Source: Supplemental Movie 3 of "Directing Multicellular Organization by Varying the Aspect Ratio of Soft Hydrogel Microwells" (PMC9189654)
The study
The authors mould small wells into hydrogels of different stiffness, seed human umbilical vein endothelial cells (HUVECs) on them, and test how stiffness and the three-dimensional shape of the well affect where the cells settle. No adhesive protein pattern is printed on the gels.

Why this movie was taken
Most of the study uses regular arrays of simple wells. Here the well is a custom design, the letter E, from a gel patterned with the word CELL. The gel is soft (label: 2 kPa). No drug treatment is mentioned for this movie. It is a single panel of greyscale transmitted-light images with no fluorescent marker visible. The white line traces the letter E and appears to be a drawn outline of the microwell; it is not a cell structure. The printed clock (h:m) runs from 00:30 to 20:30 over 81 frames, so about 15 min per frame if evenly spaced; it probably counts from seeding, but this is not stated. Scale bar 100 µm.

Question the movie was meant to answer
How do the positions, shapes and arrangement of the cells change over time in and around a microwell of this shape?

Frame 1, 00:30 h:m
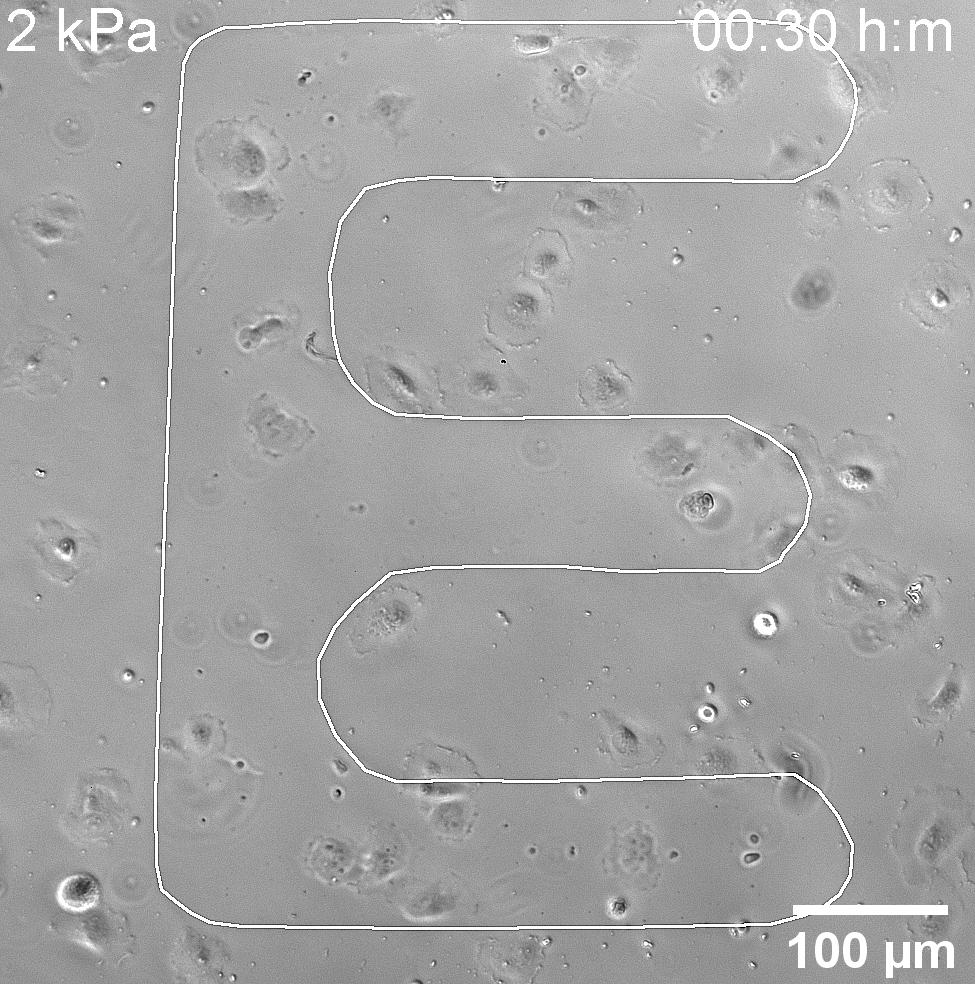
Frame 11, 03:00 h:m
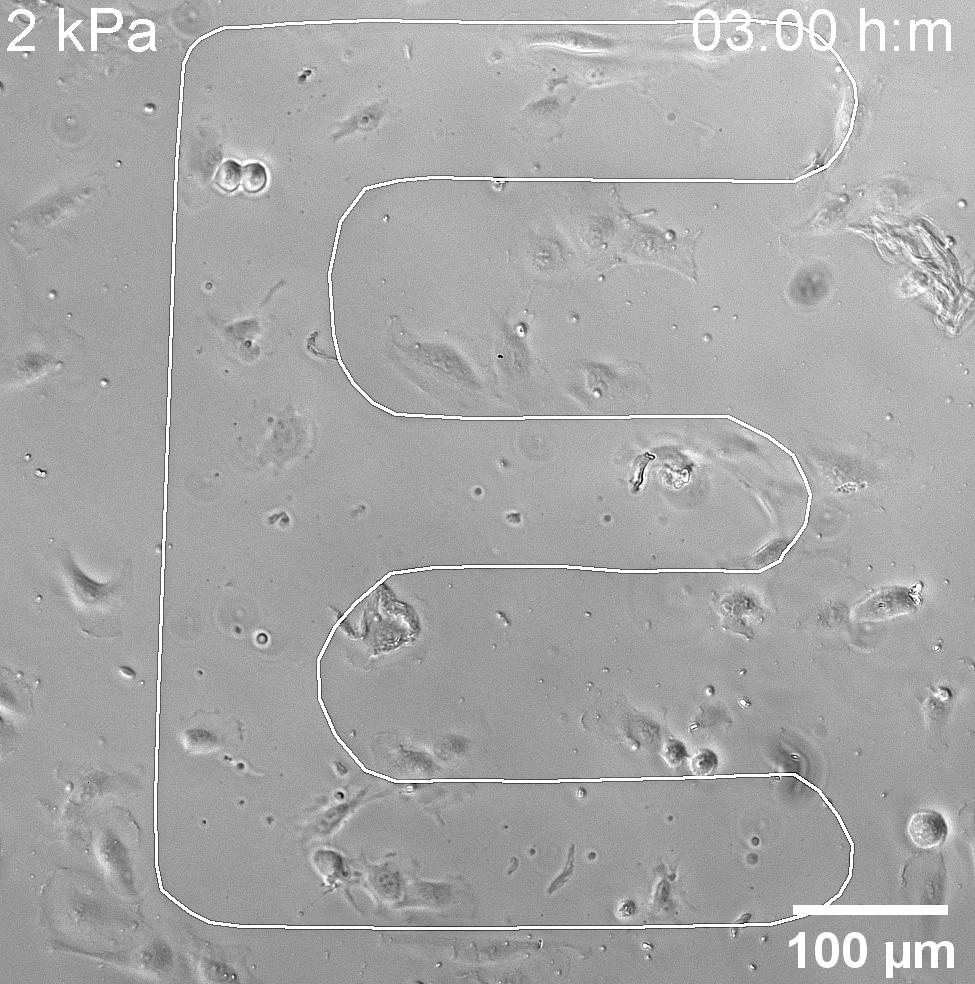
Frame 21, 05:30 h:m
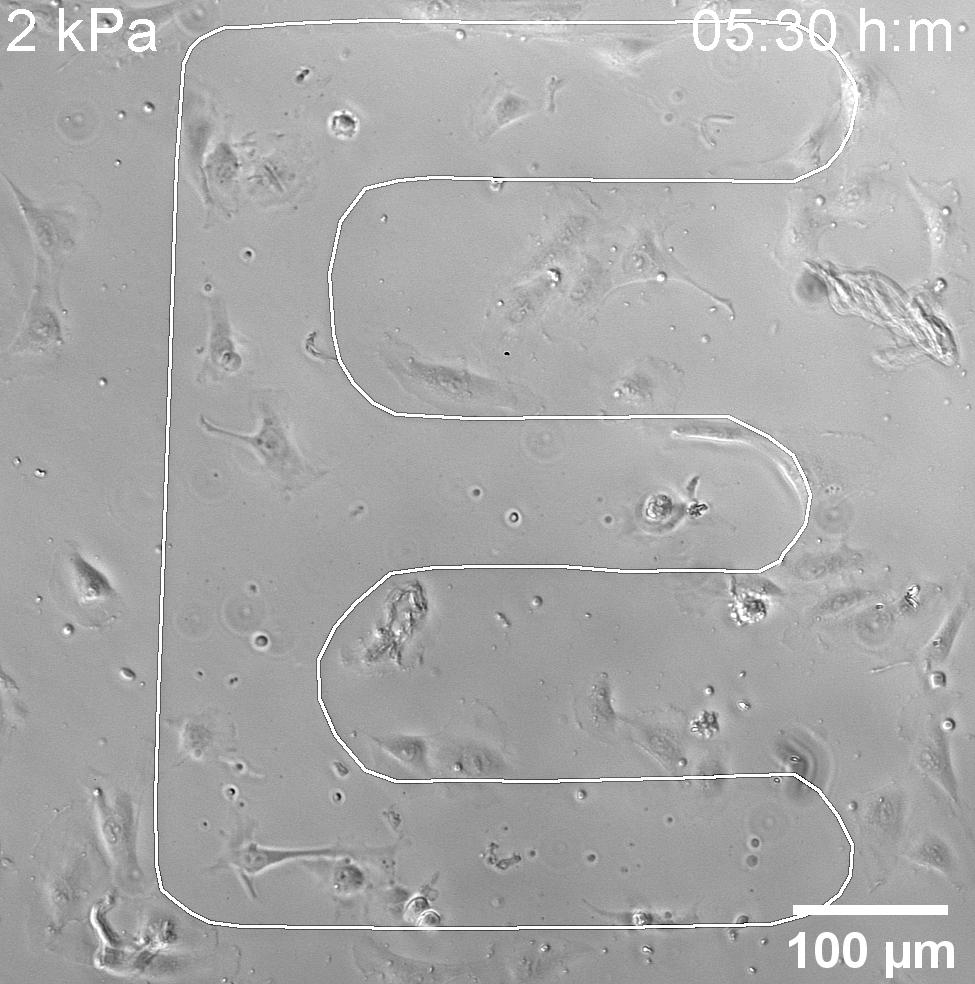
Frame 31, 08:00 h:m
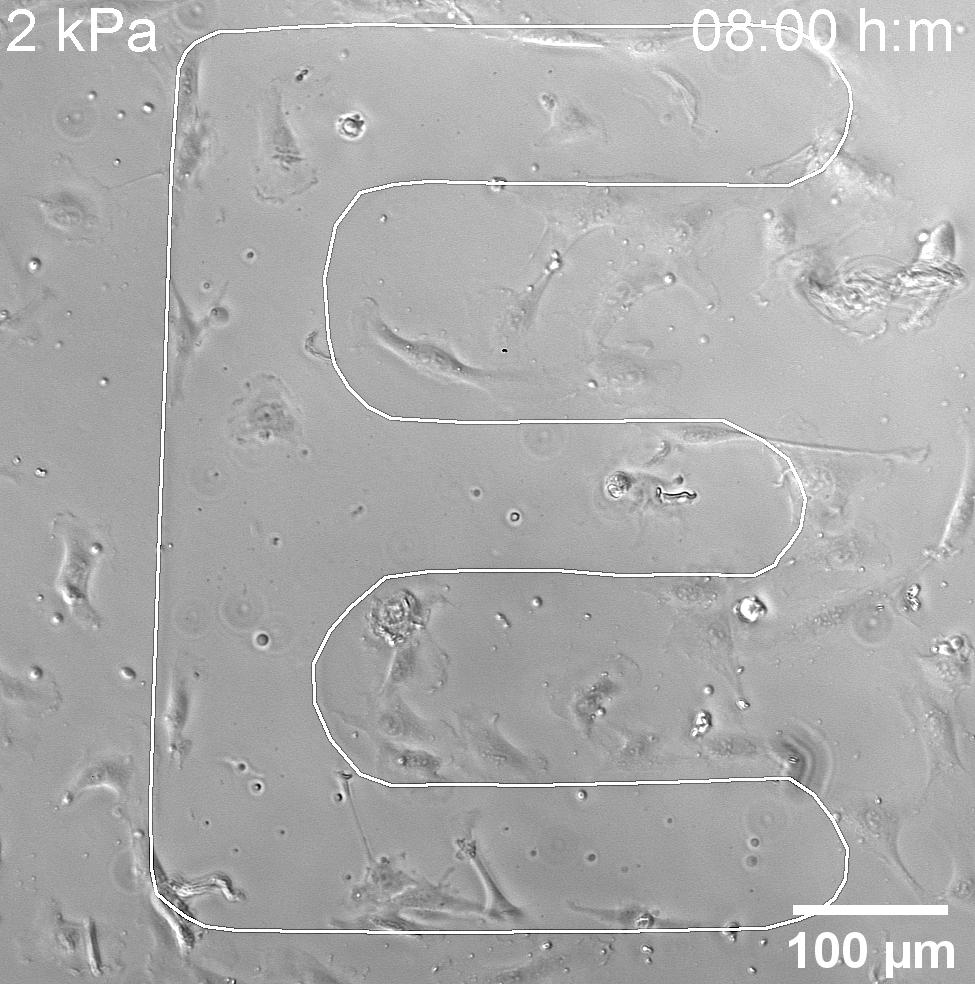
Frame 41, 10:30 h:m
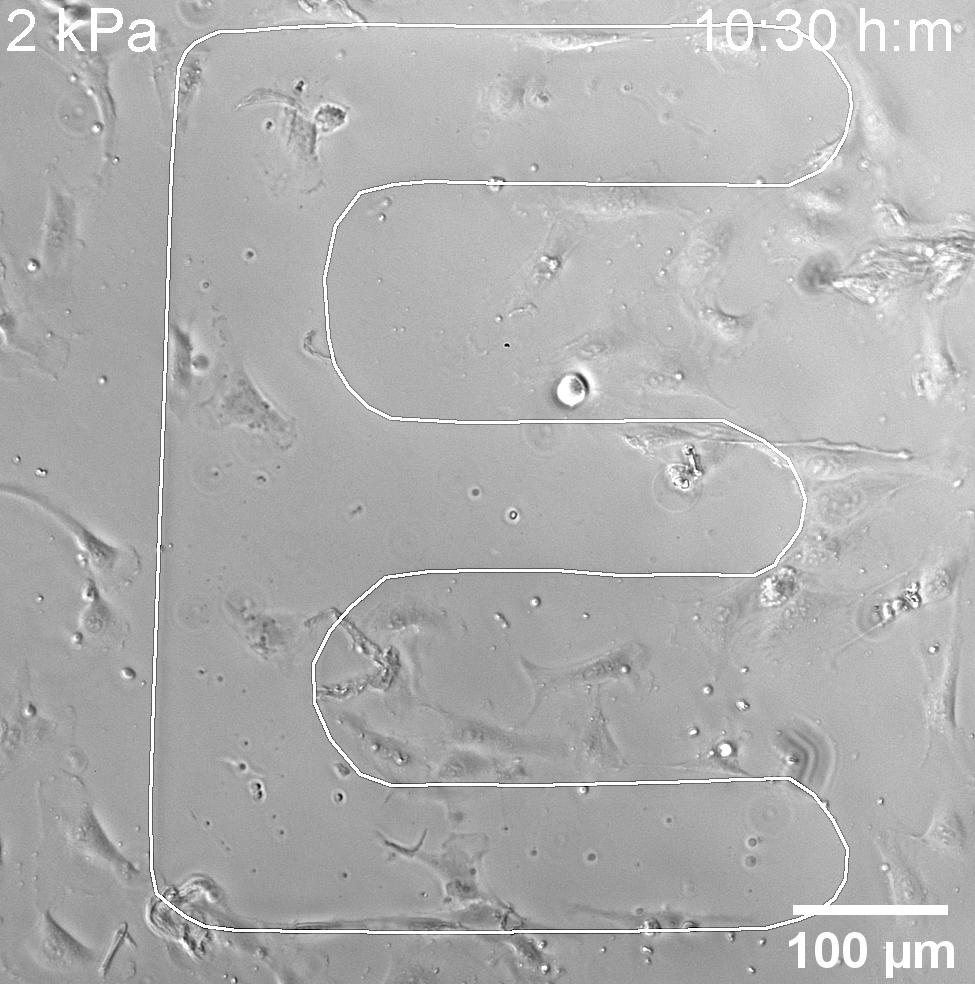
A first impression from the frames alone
Division within the gaps may account for most of their gain, while the letter loses cells through exit or loss. The notes' rough counts go from 22 to 13 cells in the letter and from 12 to 18 in the gaps. The gaps have roughly half the letter's area, so starting densities were similar and the end densities differ by roughly 2.5-fold (my estimate from the outline). About five probable divisions lie in the gaps (near 03:00, 06:30, 10:30, 14:45 and 16:30). That is almost the whole gain of six, so net migration into the gaps need not be large. The letter had about three probable divisions (03:00, 05:30, 17:45) yet lost about nine cells, so roughly a dozen net departures or losses are implied, more than the crossings noted. Redistribution may therefore reflect two processes, local proliferation in the gaps and leakage or detachment from the letter, rather than one preference.

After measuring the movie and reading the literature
Division and immigration both fill the E's gaps
In one movie, the spaces between the arms of an E-shaped well became crowded while at least six cells divided there and at least five crawled in from the letter; the letter lost cells over its edges, and none was seen coming loose.

Endothelial cells settled at similar density in an E-shaped soft well and in the two gel strips between its arms; by 20 h the strips were over twice as dense. The first reader asked whether cells multiplied there or crawled in.

What cannot be settled comes first. This is one well, scored by eye without a nuclear label. Five entries against two exits is not a significant net flow (p = 0.45), births are 6 of 11 gross additions (interval 0.23-0.83), and ledgers for each gap and for the letter miss by one to five cells. The open mouths were not fully scored. No replicate or proliferation block exists here, and I could not view the other two movies.

The change itself holds. The gaps measure 0.54 of the letter's area. My counts go from about 24 to 15 in the letter and from 12, two still unattached, to about 19 in the gaps. Fig. S22A of the source shows the same change. Stage jumps occur, but the outline follows them.

The divisions also hold. All five proposed gap divisions are confirmed and a sixth, at 04:15, had been missed. All three letter divisions are confirmed. Gap births are thus close to the net gain of about seven.

That does not make migration negligible. At least five cells crossed from letter to gap, three carrying debris, rods or crystals that make them easy to follow, and two crossed back. The rod-bearing immigrant of f57-58 appears to be the cell that divided at f65, so the two sources are linked.

The letter lost cells over its border: about ten departures were followed, five into the gaps and about five over the tips or top edge. No detachment was seen, and two rounded, blebbing letter cells both re-spread. About four letter cells remain unaccounted for.

Gap cells are not shown to divide faster: 2.0 against 0.77 per 100 cell-hours, p = 0.19, and no count variation tried made it significant.

The source passages I read give divisions per well only. On pillars and pits, epithelial cell numbers differed by region while dividing fractions were similar; on sinusoidal surfaces Ki67 did not follow curvature. Both favoured migration. What remains here is a small, single-well list of births and crossings: a caution that endpoint density mixes the two. Why cells leave the letter was not tested.

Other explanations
R1. Gap gain essentially from division, migration negligible (reader's strong form). For: 6 births vs a gain of ~7; net crossing not significant (p = 0.45). Against: at least 5 entries, three marked, and one birth from an apparent immigrant. Likelihood 0.15.

R2. Redistribution by migration alone (source framing). For: entries, and a letter emptying over its border. Against: 6 clear gap divisions. Likelihood 0.05.

R3. The change is miscounting or outline drift. For: faint overlapping cells, a drawn outline, ledgers missing by 1-5. Against: over 2-fold density change, same change in Fig. S22A, outline follows the jumps. Likelihood 0.05.

R4. Letter loss mainly by detachment or death. For: about 4 letter cells unaccounted for (19 expected, ~15 counted). Against: about 10 border departures; 2 of 2 rounded cells followed re-spread. Likelihood 0.05.

R5. Higher division per gap cell (can coexist with the main account). For: 6-7 vs 3; per area 0.69 vs 0.19 per 10,000 µm², p = 0.07. Against: not significant per cell (p = 0.19) or per area. Likelihood 0.2.

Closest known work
Nearest: PMC4084502 (Kim 2014; opened, passages). Epithelial cells on pillars and pits, time-lapse traced for division and migration. Regional increase in number was 1.8-2.8-fold higher in one region, while the fraction of dividing cells was similar; heterogeneity was attributed to migration. Same: division versus migration by region on topography. Differs: cell type, substrate, feature size, and cells favouring walls and pit bottoms.

PMC6162274 (curvotaxis 2018; opened, passages). Ki67 showed no correlation with curvature, so positioning was ascribed to migration. Same control question; differs in surfaces and direction of preference.

PMC9189654 (source; opened). Redistribution and per-well division rate, not the partition.

PMC4268690 (division-induced vortices in endothelial monolayers): abstract only, not opened.

Left as new: only a per-region list of births and crossings for HUVECs in one soft E well.

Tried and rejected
My earlier draft said the budget closed at 19 and split the gain two thirds to one third. Withdrawn: the sum agrees only because an excess in the upper gap and a deficit in the lower gap cancel, and the share's interval is 0.23-0.83.
The automatic blob detector caught bright mitoses but also debris and crystals, and missed dimmer events, so scoring was by eye.
Detachment as the main letter loss: not supported.
Not counted: possible middle-arm division f7-9, daughters not separable; possible second cell beside the crystal f27-34.
Could not be run: full mouth traffic and a view of the other movies (image allowance spent); a proliferation block.

